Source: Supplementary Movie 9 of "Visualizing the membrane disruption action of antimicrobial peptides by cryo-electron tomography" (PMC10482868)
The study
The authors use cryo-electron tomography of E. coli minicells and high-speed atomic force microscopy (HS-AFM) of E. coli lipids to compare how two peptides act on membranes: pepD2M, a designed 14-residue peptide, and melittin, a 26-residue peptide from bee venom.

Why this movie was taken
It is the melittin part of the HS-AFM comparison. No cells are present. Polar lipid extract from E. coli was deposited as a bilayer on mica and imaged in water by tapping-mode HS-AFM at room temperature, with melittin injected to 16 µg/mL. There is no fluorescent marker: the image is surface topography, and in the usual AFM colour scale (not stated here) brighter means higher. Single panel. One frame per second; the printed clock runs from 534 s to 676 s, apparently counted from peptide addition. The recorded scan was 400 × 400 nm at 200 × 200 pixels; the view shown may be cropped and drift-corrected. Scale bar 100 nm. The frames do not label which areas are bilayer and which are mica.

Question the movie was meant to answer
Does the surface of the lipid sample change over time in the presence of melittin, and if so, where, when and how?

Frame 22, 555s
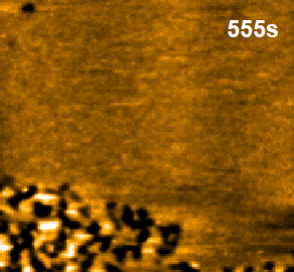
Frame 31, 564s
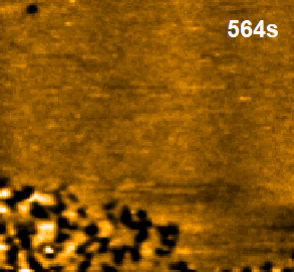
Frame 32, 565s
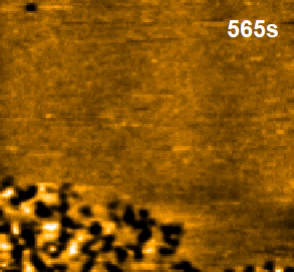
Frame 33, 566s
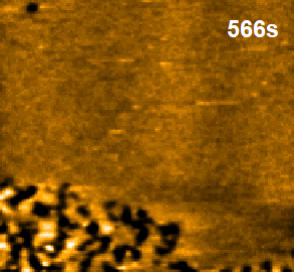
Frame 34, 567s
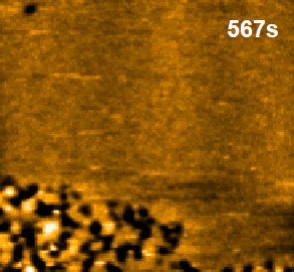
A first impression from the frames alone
Small defects appear one by one at fixed sites in the level bilayer while the old damage border stays still. Seen in frames: shallow dips of about 10 nm appear at sites that were level before (near the lone pit from 555 s, far side from 577 s, beside the clock at 620-621 s, further ones from about 646-653 s, far edge from 666 s) and recur in place. None grows out of the damaged border. Inference: disruption spreads by independent local nucleation rather than by an advancing edge, perhaps where melittin crowds a packing or support defect. Most dips stay shallow, so they may be thinned bilayer, a possible state before a pore. Tip contact and support defects could give the same picture.

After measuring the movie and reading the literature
Small membrane dimples appear at fixed spots
In one melittin-treated E. coli lipid sheet, seven shallow dips about 10 nm wide appear one after another and stay where they formed, but the paper already shows and plots four of them plus the older pit, and the supposed old damage is bare mica that lipid is slowly filling.

The cause is untested first of all: no peptide-free scan is supplied, so what follows describes what one melittin-treated field does.

The dips are real. Seven of seven candidate sites cross a threshold set by 2,000 level control points, between 556 and 664 s, and are low at the end. In the last 24 frames they score 6.4-15.7, while no other level pixel exceeds 3.8 as a dip or 4.1 as a bump. They are about 8.5-14 nm across and hold position within about 2 nm. An eighth, lower down, lasted three seconds and became a bump.

Two parts of the first description fail. The lone pit was there from the first frame. The 'old damage' is not a damaged bilayer: Fig. 6c shows that corner as bare mica, later covered by deposited lipid. Its outline holds, but its gaps lose about 31% of their area. Membrane opens in one place while lipid fills another; the authors report both.

Spread from that network is excluded for seven of seven lasting dips, which lie at least 158 nm away. Independent nucleation is not shown: three of seven lie within 60 nm of the pit (p about 0.01, post hoc). The lower half stays empty of lasting dips, but the brief eighth dip weakens any edge rule.

Thinned bilayer is likely. Authors' raw heights at this dose have a median near 1 nm, N = 11, though two reach about 1.7 and 2.1 nm, in a bilayer about 4 nm thick. None of the seven is seen becoming a hole. Tip damage is less likely, since Fig. 7 reports no pores with pepD2M at 4 µg/mL, but that is another peptide. Movie 4 gains dips after starting with none, and also some bumps; Movie 5 gains one faint dip; Movie 6 could not be judged.

The paper marks and plots four of the seven plus the pit, and calls them possible thinning dimples. Three late sites are unmarked. Daptomycin dimples of similar size diffuse; a melittin hybrid on the same lipid makes deeper defects, some resealing.

One loose end: figure and movie disagree on times and on the order of #10 and #11 (605 and 641 s against 618 and 578 s). A clock shift alone cannot explain the order.

Verdict: confirmed, ordinary, in the paper.

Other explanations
Tip contact or slow bilayer ageing (about 15%). For: scanned every second, no peptide-free control. Against: Fig. 7 'No Pore' at 4 µg/mL pepD2M; Movie 4 has none in its first 15 frames; 7 of 7 lasting dips are in the upper half although planted dips are recovered equally well below, which uniform tip damage would not predict. Not excluded.

Mica or packing defects choose the sites and set the pattern (about 13% as the main cause; compatible with the leading reading). For: positions fixed within about 2 nm, unusual in a fluid bilayer by inference. Against: no direct evidence; sites were level before onset.

Noise, drift, compression or clock overlay (under 2%). Against: controls and opposite-sign check, registration, same sites in Fig. 6a. The clock-side site borders the printed text but is also in the figure.

Advancing damage edge (under 2% for the seven lasting dips). Against: distances and steady outline. The brief eighth dip, 83 nm from the network, is nearer.

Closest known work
PMC10482868 (source; opened): nearest. Same recording, 4 of 7 new sites plus the pit marked, read as possible thinning dimples. Left as new: three unmarked late sites and the stationarity measurement, both minor.

PMC10672887 (opened, passages): CM15, a cecropin-melittin hybrid, on E. coli polar lipid. Same: punctate local defects, some reseal. Differs: mostly 2-4 nm deep, about 8 min per image, no initial thinning.

PMC7725780 (opened, passages): daptomycin by HS-AFM. Same: dimples 7 ± 2 nm wide, 0.9 ± 0.3 nm deep. Differs: they diffuse and fuse; these stay put.

PMC8465339 (opened, only references matched): AFM of peptide-induced defects; cites melittin work on gold, not read.

PMC8219408 (abstract only): pores against propagating fractal fronts.

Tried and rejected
Noise or compression: rejected. Drift: rejected. Poor detection below as the reason for the empty lower half: rejected; planted 20-level dips recovered 66% above and 71% below, 30-level 99% and 100%, but 10-level only 2% and 0.7%, so very faint dips would be missed everywhere. Edge avoidance: weak after clustering and the brief low dip. Old damage border: rejected as a description. Movie 6 detections: unusable, and in Movies 5 and 6 raw dip and bump counts were similar before restricting to changes in the interior. Depth in nm from the movie: not attempted; scale unlabelled and the pit clips.

